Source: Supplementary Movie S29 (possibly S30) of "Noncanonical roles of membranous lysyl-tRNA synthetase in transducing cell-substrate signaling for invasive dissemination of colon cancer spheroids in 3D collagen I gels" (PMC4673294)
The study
The authors embed spheroids of human colon cancer cells in 3D collagen I gels (2 mg/ml), alter KRS and possible signalling partners, and film how the cells behave.

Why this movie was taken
It probably belongs to the series on HCT116 spheroids with stable KRS knockdown (shKRS), with or without stable expression of ERK1/2, paxillin or both, alongside KRS-expressing cells. Which of these conditions is shown is unsure. Single panel, greyscale transmitted-light time-lapse with no fluorescent marker. Imaging began about 3 h after embedding. The printed clock runs from 00:00 to 001:15:30, read as day:hour:minute (39.5 h); the supplement says "every minute for 30 min", which probably means one frame every 30 min. Many frames in the file are repeats. Scale bar 40 µm.

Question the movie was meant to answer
How do the spheroids and the cells at their edges behave in the collagen gel over time under this condition?

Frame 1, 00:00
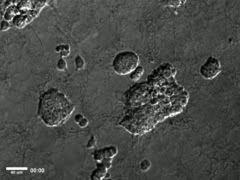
The system is a set of human colon cancer cell clusters, probably HCT116, held in a fibrillar collagen I gel. Cadherin junctions normally keep such epithelial cells together, while integrins grip the collagen and signal through focal adhesion proteins such as paxillin and through ERK to actomyosin. Cells leave a cluster when matrix traction and protrusion outweigh cohesion. Lysyl-tRNA synthetase (KRS) charges tRNA with lysine, but other work also describes a pool at the plasma membrane that promotes tumour cell migration (PMC7073917). The experiment asks whether edge cells can still invade when this pathway is altered, and perhaps whether ERK or paxillin restores invasion; which condition this is remains uncertain.

About 3 h after embedding, the clusters are largely cohesive, with no clear stream of escaping cells. The largest, roughly 140 µm long, is unevenly compacted: rounded cells bulge individually in one part, while elsewhere their boundaries blur into a tighter mass. Its pointed corner may be an early site of matrix attachment. A neighbouring spheroid is smooth and round, as expected where cohesion and cortical tension dominate. Scattered single cells and doublets are mostly round, though a few taper, perhaps beginning to grip collagen. They cannot be counted as emigrants, since they may have been embedded that way.

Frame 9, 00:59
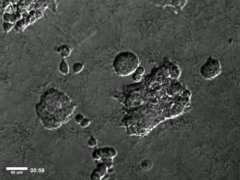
Over this first hour, edge cells begin to probe the collagen, but cohesion still holds them in their clusters. Along one end of the largest cluster, the fairly even border becomes angular and ragged, and by 00:59 a thin spike reaches into the gel, probably an actin-driven protrusion testing for integrin grip. The opposite long flank stays smooth, so activity is local rather than a general swelling. Cells inside the cluster shift and its upper lobe bulges, yet none leaves.

The pointed corner I suggested as an attachment site has become blunt and frayed, so any hold there was not stable. The irregular spheroid briefly extends a pointed edge around 00:29, then loses it and becomes more scalloped, suggesting cycles of protrusion and retraction. The smooth spheroid hardly changes, consistent with strong cortical tension. Among the single cells, one tapered cell rounds up while its neighbour lengthens, so tapering is reversible and does not by itself show sustained migration.

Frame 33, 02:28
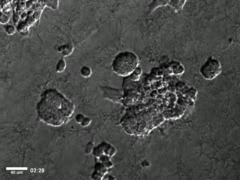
The largest cluster has turned one probe into a sustained protrusion, the first clear sign that its edge cells can hold the collagen. The thin spike at its ragged end lengthens through each time point and widens into a two-edged, pale lamella, about 45 µm long by 02:28. Its persistence suggests that actin assembly is now backed by integrin adhesions, though these cannot be seen. It stays joined to the cluster, so this is extension of a leading edge, not escape.

The neighbouring lobe instead smooths and rounds, probably as cortical tension pulls in its smaller projections, while cells in the upper part bulge more individually, suggesting locally looser contacts. Cohesion and invasion therefore vary within one cluster. The irregular spheroid loses its remaining pointed edge, and the smooth one remains round.

One single cell rounds up between 01:30 and 01:59 and ends about 15 µm from its earlier position, so elongation is not needed for displacement here.

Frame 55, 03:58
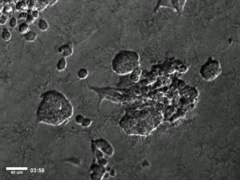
The edge cells now combine anchored collective extension with the first separation of individual cells. In the largest cluster, the lamella fills with what looks like a cell body by 02:59, then forks. By 03:58 two tapered arms grip divergent directions and the longer reaches about 60 µm from the base. Cells behind it line up in streaks along the same axis while the lower lobe stays compact, suggesting that a leader's traction is passed to followers through intact junctions. A thin flank process appears by 02:59 but fades by 03:58, so most probes still fail to hold.

A single cell that lay just off the lower cluster at 00:00 slides along its side, clears it by 03:29 and ends about 40 µm away, tapered with a thin tail, as in mesenchymal migration. It passes the cluster rather than escaping from it, so it reports single-cell motility, not loss of cohesion. The real departures are in the upper corner cluster, where several edge cells separate as rounded or ovoid bodies, probably through weakened cohesion, though some remain touching. Even the smooth spheroid turns slightly angular, hinting at local changes in tension or adhesion.

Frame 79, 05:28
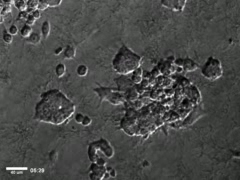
The largest cluster is now engaging the gel at several edges while its first leader loses ground. The leader's longer arm shortens by about 10 µm and its side arm also shrinks, probably because adhesions release faster than new ones form. The aligned streaks behind it give way to rounded cell outlines, so any pull on followers that I inferred earlier was not sustained. Meanwhile, the once-smooth lower flank grows short spikes and, from 04:29, a thin fan-like lamella, and an upper edge cell tapers toward the neighbouring small spheroid.

The smooth spheroid is no longer a passive ball: it draws out a pointed corner by 04:59 that is sharper by 05:28, probably where local protrusion and grip overcome cortical tension.

The single cell that passed the lower cluster travels about 40 µm more by 04:59, then rounds and blurs, possibly moving out of focus. One cell freed from the corner cluster becomes spindle-shaped, while another single cell elongates and rounds again: these cells still switch shape readily.

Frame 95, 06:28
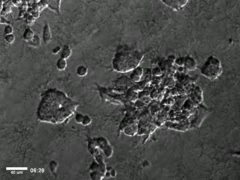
The largest cluster now spreads as a sheet of cells into territory its edge had already gripped. The lamella on its lower flank advances only slightly, but between 05:28 and 05:59 the smooth border behind it breaks up and granular cell material fills the gap. This suggests that the adhesions held while cells flowed or spread forward, probably as cortical tension relaxed. Another flank spike lengthens into a forked process, whereas the first leader's body thins and its tip slips back slightly. The tapered upper edge cell reaches the neighbouring small spheroid by 05:59 and stays in contact, so one edge now holds other cells rather than gel.

The point on the once-smooth spheroid beside this cluster dissolves into a frayed fringe, so that grip was not stable. Across the gel, the irregular spheroid withdraws one side and extends a peak on the opposite one, which looks like polarisation.

Cohesion can also re-form among single cells: one moves about 10 µm to meet a neighbour and rounds. The blurred migrating cell sharpens again with a tail, supporting movement through focus.

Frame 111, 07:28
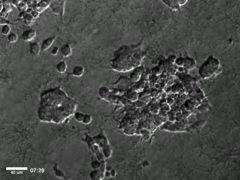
The cells are turning grip over quickly: the first leader pulls its body forward and rounds up. Its fork resolves into one taper by 06:59. By 07:28 a round body about 20 µm across sits near the former tip, still joined to the largest cluster. Adhesions probably released while the cortex contracted; mitotic rounding is possible, but no division is visible.

On the lower flank, the sheet holds its ground while its angular front blurs, so spreading has slowed, and the forked process beside it shortens. The adjacent spheroid instead lengthens and draws out a new peak. Across the gel, the irregular spheroid's peak flattens by 07:28, so the polarisation I suggested did not last.

Two cells that left the corner cluster advance another 15–20 µm and come up to the loose cells, so separation there has become real migration. Cohesion among the loose cells is brief: several touching pairs separate while their members stay mostly round. The lower cluster puts out two horn-like processes, and the single cell that passed it becomes a spindle with processes at both ends, consistent with renewed mesenchymal migration.

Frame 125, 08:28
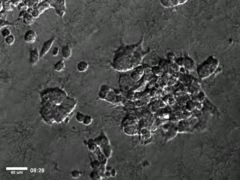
Edge cells are regaining the gel on fronts away from the first leader, so invasive activity has moved around the largest cluster. A new lamella fans out beside its lower-flank sheet by 07:59, and thicker cell material occupies it by 08:28: extension first, filling second, as seen earlier on this flank. On the outer flank, a process draws out into a long point with a straight border, probably actomyosin under tension from a distal adhesion. The first leader stays rounded and joined to the cluster, without dividing.

The adjacent spheroid now extends several spikes with concave edges between them, which suggests a contractile cortex suspended from separate grip points. The irregular spheroid instead forms a cleft, so its cells are rearranging or locally loosening contacts.

The single cell that passed the lower cluster stretches by 07:59, then rounds about 35 µm further on. A thin strand remains near its former position, probably a retraction fibre or remodelled collagen. It therefore seems to alternate between mesenchymal elongation and rounding while still making progress.

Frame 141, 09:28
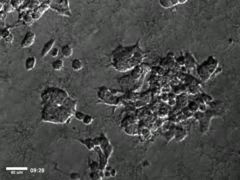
The largest cluster's lower flank is losing its shared front and breaking into separate probing fronts. Its border is still continuous at 08:59, but by 09:28 it has pulled back between two short curved lobes and a separate finger-like process. Adhesions probably held at those points while the edge between them contracted. The outer point I described as tense has not held: broader, ragged processes replace it, and a tapered edge cell now projects beside them.

The first leader re-engages the gel, lengthening from its rounded state and putting out thin points. With no division visible, its rounding looks more like a pause in adhesion than mitosis. The adjacent spheroid trades its tall spikes for shorter ones at several sites, while the irregular spheroid's cleft becomes less distinct, suggesting its cells re-compact. Its corner also regains contact with two round cells that have lain beside it since the start.

The lower cluster extends one horn by about 15 µm, and a thin process now links the corner cluster to a nearby cell pair. The roaming single cell barely moves. Among the loose cells, one rounds and another lengthens, so shape switching continues.

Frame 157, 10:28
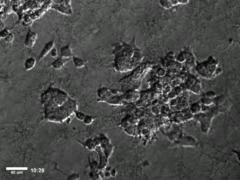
The largest cluster is beginning to push a single cell out of its lower flank, close to an escape but not yet one. Where the two curved lobes had held the gel, a rounded body bulges out by 09:58. By 10:28 it has flattened into a spindle about 35 µm long lying along the flank, still joined to the cluster by thin cell material, so protrusion probably came first and the cell body followed. The finger-like process beside it has filled into a broad triangle with a steady tip, consistent with a durable adhesion. Between the outer edge cells and the upper lobe a notch opens, suggesting weaker contacts there.

The first leader's arm now contains a distinct second body behind it, so a follower may be advancing. The cell beside the adjacent spheroid stretches from round to spindle-shaped.

Three round loose cells turn angular and meet through short processes by 09:58, and remain joined at 10:28, so cohesion is also being rebuilt. The irregular spheroid smooths into a compact polygon, supporting re-compaction.

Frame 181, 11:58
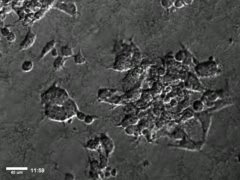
Two edge cells on the largest cluster's lower flank have joined fronts instead of escaping, so the near-escape I described has become a collective extension. The spindle swings outward by 10:58, then thins into a long, taut process by 11:28 while staying tied to the cluster. The neighbouring triangle barely moves until then. By 11:58 its tip has advanced about 25 µm and meets the spindle, enclosing a window of gel. The cells have probably formed a contact there, or are following the same collagen strand, but overlap in projection is possible.

The straight borders of both cells suggest actomyosin tension between adhesions. The outer flank agrees, drawing out a straight process about 50 µm long. With these extensions the cluster covers about twice the area it did at 00:00, so local gains have added up to real spreading. The first leader holds its outer position but becomes blunt-ended, so it is anchored without advancing.

The irregular spheroid draws out a new peak, and the outer of the two round cells attached to its corner sends a fine process toward the largest cluster. It follows a faint line in the gel that was there from the start, perhaps a collagen strand. The lower cluster loses its extended horn. The three loose cells remain linked, one growing a thin spike, while a nearby single cell rounds fully.

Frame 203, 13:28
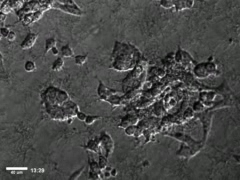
The joined front on the largest cluster's lower flank has held for 90 minutes and is now extending together, which favours a real contact over overlap in projection. By 12:29 new broad feet spread from the junction. By 13:28 one has reached about 30 µm beyond the former meeting point, while elongated cell bodies still tie it to the cluster. The gel window stays open between concave borders, as expected of contractile cells pulling between a few anchors. A thin lamella also fans out along the outer flank by 12:29 and persists, and the first leader draws its blunt end into a sideways peak, so it is re-polarising.

Inside the cluster, cells align around a rounded central body, perhaps by flow or wrapping, though a focus shift could contribute. The irregular spheroid keeps its peak through 12:59, then loses it. The three linked loose cells separate, so that cohesion was temporary, while a rounded cell near the lower cluster becomes a spindle by 12:29.

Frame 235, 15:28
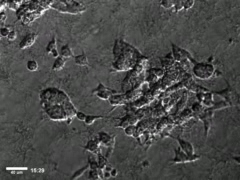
The joined front on the largest cluster's lower flank has broken, leaving one edge cell on the brink of escape. The two cells still meet at 13:59, but by 14:29 the outer one no longer reaches the junction. Its tip draws back about 20 µm by 15:00, opening the gel window. Contractile tension probably outpulled the contact, so my reading of a durable junction was too strong. Its partner keeps the outer foothold, flattening it into a straight front about 45 µm wide. By 15:28 its body has shifted outward and only a thin tether links it to the cluster, as expected when matrix grip outlasts cell-cell adhesion.

The upper lobe sharpens a spike into a triangular extension that persists from 14:29. The first leader's body narrows at its neck yet stays attached. Cohesion is gaining elsewhere: the small spheroid attached to the upper edge smooths its bulges into one compact body, the once-smooth spheroid now appears continuous with the cluster in projection, and neighbouring loose cells touch again. The irregular spheroid smooths into a teardrop whose straight side runs to its attached cell pair, as if pulled. The central rounded body becomes indistinct, through flattening or movement out of focus.

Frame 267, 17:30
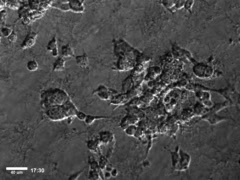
The edge cell has escaped the largest cluster's lower flank: matrix grip has finally outlasted its cell-cell contact. Its body gathers forward and the broad front narrows by 16:00. The tether thins to a strand at 16:29 and no longer spans the gap by 16:59. By 17:30 the cell stands about 20 µm clear, compact and boxy, with spikes still pointing back, probably remnants of the tether or new probes. It may hold two cells, since two dark bodies show within it.

The flank keeps probing without it. A short process beside the old exit lengthens steadily to about 40 µm, while the spike left by the retracted partner broadens into a low foot, so that cell has regained grip.

The irregular spheroid develops a cleft between two lobes from 16:29, reversing its re-compaction. The central rounded body reappears, clustered with smaller round bodies, so flattening was not the lasting explanation for its fading; focus, crowding or cell death could explain this.

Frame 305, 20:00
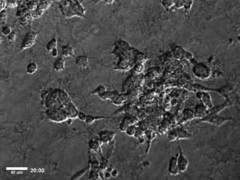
A second cell is leaving the largest cluster's lower flank near the earlier exit, so this stretch of edge repeatedly favours matrix grip over cohesion. A small dark foot grows at the flank from about 18:00, reaches further into the gel by 19:00 with a dark streak of cell material behind it, then broadens behind a straight front. By 20:00 a body about 40 µm long lies along the flank, apparently separated by only a narrow gap, though thin contacts could be hidden. The sequence again suggests protrusion first and body transfer second.

The earlier escapee resolves into two teardrop-shaped cells as a cleft deepens between them. This supports my suspicion that two cells left together, although late cytokinesis cannot be excluded. They gain little ground, probably while rebuilding adhesions.

The irregular spheroid's cleft closes, so it has re-compacted yet again. The two round cells at its corner form a stalk, and the outer one holds a taut process roughly 30 µm long toward the largest cluster. Below the largest cluster, the lower cluster has opened up: its upper cells and the rest are now joined mainly by strands across a gap. The neighbouring flank process shortens slightly, while most scattered single cells stay in place.

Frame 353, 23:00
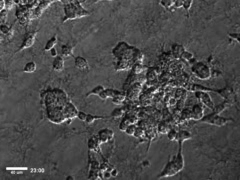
The escaped pair has reconnected with the cell leaving behind it, so separation from the largest cluster is reversible. By 20:30 the upward spike touches the second cell's foot, and the cleft between the two teardrop-shaped bodies fades, as their contact tightens or they overlap. From 21:30 the pair spreads a pointed front away from the cluster, reaching about 45 µm long while a roughly 30 µm strand still ties it back. That strand persists and thickens, so it probably bears load between leading adhesions and a new cell contact. The second cell's exit has stalled: its rear rounds up beside the flank.

Clusters are also reaching for each other. A cell emerges from the largest cluster by 21:00 and settles at the tip of the process sent out by the two-cell stalk on the irregular spheroid. By 22:00 the two appear to touch, a probable bridge between clusters. The faint line already present along this axis could be a collagen strand that guided both.

Elsewhere, an upper corner-cluster cell extends a long process around 22:00, then retracts it, while the short flank process thins to a strand, suggesting its cell body withdrew.

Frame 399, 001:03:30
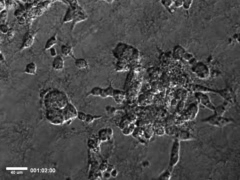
The escaped pair has become a short invading chain, with the strand behind it serving as a route for a cell body as well as a tether. From 23:30 to 24:00 the narrow strand fills, and by 24:30 an elongated cell about 50 µm long occupies it, joined tip to tail with a leader running out of view. The filling begins at the pair's end, so one partner probably stretched or slid back along it. The straight sides and lasting upper contact suggest cohesion under tension.

The second cell's escape has reversed: its rounded rear persists through 24:30, then flattens into the flank. Nearby, the thin process shortens and disappears as edge cells bulge as distinct spheres, probably with weaker grip.

The probable bridge between clusters has not lasted. By 24:00 the fine end of the stalk's process no longer reaches across, and the facing cell moves outward beside it, still necked to the largest cluster. Sharp clefts divide the irregular spheroid into rounded lobes from about 24:30, another swing away from compaction. The chain-like arm between the clusters adds a lateral spike from 25:00.

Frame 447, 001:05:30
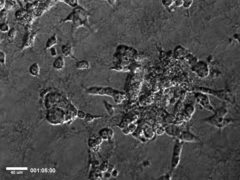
The cell facing the irregular spheroid is exchanging a rounded, necked form for mesenchymal elongation, while its link to the largest cluster shrinks to a fine strand. It becomes angular by 26:30, and by 29:00 it is a thin spindle about 30 µm long. The strand is faint at 29:00 and hard to separate from the background, so the cell is nearly free rather than clearly detached. It points across the gap rather than along the spheroid's two-cell stalk, so my suggestion that collagen guided the two together is weakened.

The nearby arm keeps its connection but loses its beaded outline and lateral spike by about 27:30, becoming a straight, smooth rod. Its cells probably stretched along the matrix and tightened their mutual contacts.

On the lower flank, a flattened edge cell draws into a wedge above the invading chain, which stays joined to the cluster: a new outgrowth beside an old one. A corner-cluster cell spreads into a thin, many-armed form, suggesting grip at several sites. The irregular spheroid's clefts soften, another partial re-compaction, while its stalk holds.

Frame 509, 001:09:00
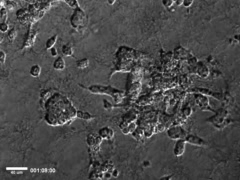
The invading chain has snapped at its outer joint, while its link to the largest cluster has held. By 001:06:30 the elongated follower loses its leader and recoils from about 50 µm to a blunt body about 30 µm long. It stays attached at its upper end, and a pointed remnant of the leader remains at the edge of view. Matrix grip and contractility probably overcame that contact, and the stored tension then shortened the follower. At the same junction, the wedge cell stretches outward by about 15 µm and a flank cell rounds into a distinct oval, so outgrowth shifts to a neighbour rather than stopping.

The spindle facing the irregular spheroid shortens and bends from about 07:00, and its strand to the cluster becomes distinct, so it was tethered throughout or soon reattached. The nearby arm advances a fine tip about 15 µm, and the once-smooth spheroid, now part of the same mass, sends a curved process toward that arm from about 07:30. The many-armed corner-cluster cell withdraws its arms and rounds by 07:30, having lost grip. The irregular spheroid's clefts soften as its main body re-compacts, though a pale outer lobe stays set apart. The process on its two-cell stalk shortens by roughly 15 µm.

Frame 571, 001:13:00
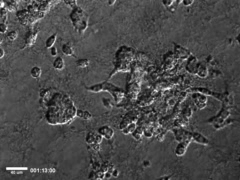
The largest cluster is reconnecting some outgrowths while releasing others, so its edge cells gain no broad front. The arm nearest the irregular spheroid draws its fine tip back about 15 µm between 10:00 and 10:30, cancelling its recent advance. The process from the once-smooth spheroid touches it at 11:00, lets go by 11:30 and touches again by 13:00. The arm bends toward it each time and a window of gel is enclosed, which suggests a contact under tension, though overlap in projection is possible. The tethered cell nearby keeps its strand until about 12:00, then becomes a blurred oval with a narrow gap beside it, so it has probably separated.

At the invading chain, the smooth oval flank cell turns broad and angular from about 11:00 and now links wedge and follower in a Y. The flank draws back behind this trio, leaving a narrow bridge. Its grip has probably strengthened as cohesion at its rear weakened. On the outer flank, edge cells align into a curved chain while their rounder neighbour loses its process.

The irregular spheroid regains its clefts from 11:00, so its re-compaction was again temporary.

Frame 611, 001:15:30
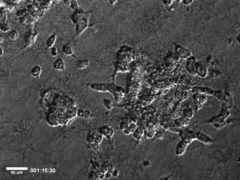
The largest cluster ends the movie still cohesive at its core, while its edge cells trade one attachment for another. The trio built from the invading chain edges outward, its leading tip gaining roughly 8 µm, while its bridge to the flank thins to a strand and the flank behind rounds into a smooth lobe. Matrix grip is probably straining that last contact, but it has not parted.

The contact between the once-smooth spheroid's process and the nearby arm is again brief: the process withdraws by 13:30, stays short, then meets the arm again by 15:30. Repeated touching and release suggests probing under tension rather than a stable junction. The arm meanwhile straightens and loses its fine tip. The isolated oval sharpens, with a thin process again spanning toward the cluster.

The compact satellite of the corner cluster spreads a thin, straight-edged lamella from about 14:00, suggesting renewed adhesion under tension. The irregular spheroid stays lobed.

Invasion here is real but local and often reversed; without knowing the condition, it cannot be assigned to KRS, ERK or paxillin.

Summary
Colon cancer cells hold together through cell-cell contacts while edge cells protrude and pull on collagen; which force wins decides whether they stay, extend together or leave. At 00:00 the clusters are mostly compact. From 00:59 to 02:28 the largest cluster's edge cells turn a spike into a sustained lamella, and by 06:28 a sheet occupies its lower flank. Its covered area about doubles by 09:00–12:00, then hardly changes. Two edge cells join fronts by 11:58, then part around 14:29. A probable pair escapes by 17:30, reconnects by 20:30 through a strand, and becomes a chain that breaks by 001:06:30. At 001:15:30 three joined cells remain tethered to the flank by a thin bridge. Two neighbours join the mass: a small spheroid touched by an edge cell at 05:59, and the once-smooth spheroid, which grows spikes and looks continuous with the cluster by about 15:00. The irregular spheroid alternates between smooth and clefted forms with little dispersal; a cell pair at its corner probably bridges to the cluster near 22:00–23:00, then retracts. Single cells switch between round and spindle shapes. Adhesion turnover and actomyosin contraction probably drive these cycles, but no molecule was imaged.

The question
The movie answers the behavioural question partly. The largest cluster's edge cells do invade collagen: lamella and sheet by 06:28, joined front by 11:58, separation by 17:30, reconnection by 20:30, and short multicellular outgrowths at 001:15:30. Its core stays cohesive. Detachment is rare there, easier in the corner cluster (from 03:29–03:58, with two cells then migrating about 40–45 µm), and not seen in the irregular spheroid. The movie therefore excludes a complete block of invasion in this condition. By file order, the paper's parental HCT116 movie also shows a spheroid spreading about twofold and shedding cells, while its shKRS2-1 movie shows small clusters that stay mostly compact. The largest cluster here behaves more like the former and the irregular spheroid more like the latter. That resemblance cannot show whether ERK or paxillin restored invasion, because the condition is uncertain, clusters in one field differ, and there is no molecular readout or replicate.

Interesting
1. *Reversible escape.* The detached pair re-linked by 20:30, and a cell body then filled the strand by 001:00:30. Strands could serve as tracks for rejoining. The sequence is fairly sure, the mechanism unsure. Test with mosaic membrane and nuclear labels, E-cadherin imaging and laser cutting of strands.

2. *Repeated use of one exit.* The lower flank produced the sheet, joined front, escape and final trio. Early cells may have aligned or degraded collagen there, or that flank may hold more invasive cells. Recurrence is clear in one cluster; the cause is a guess. Test with collagen reflection imaging, protease inhibition and lineage tracing.

3. *Cleft cycling.* The irregular spheroid repeatedly smooths and lobes without dispersing, perhaps through fluctuating contractility or cadherin contacts. Moderately sure, since focus could exaggerate clefts. Test with 3D imaging of myosin and E-cadherin, with and without ROCK inhibition.

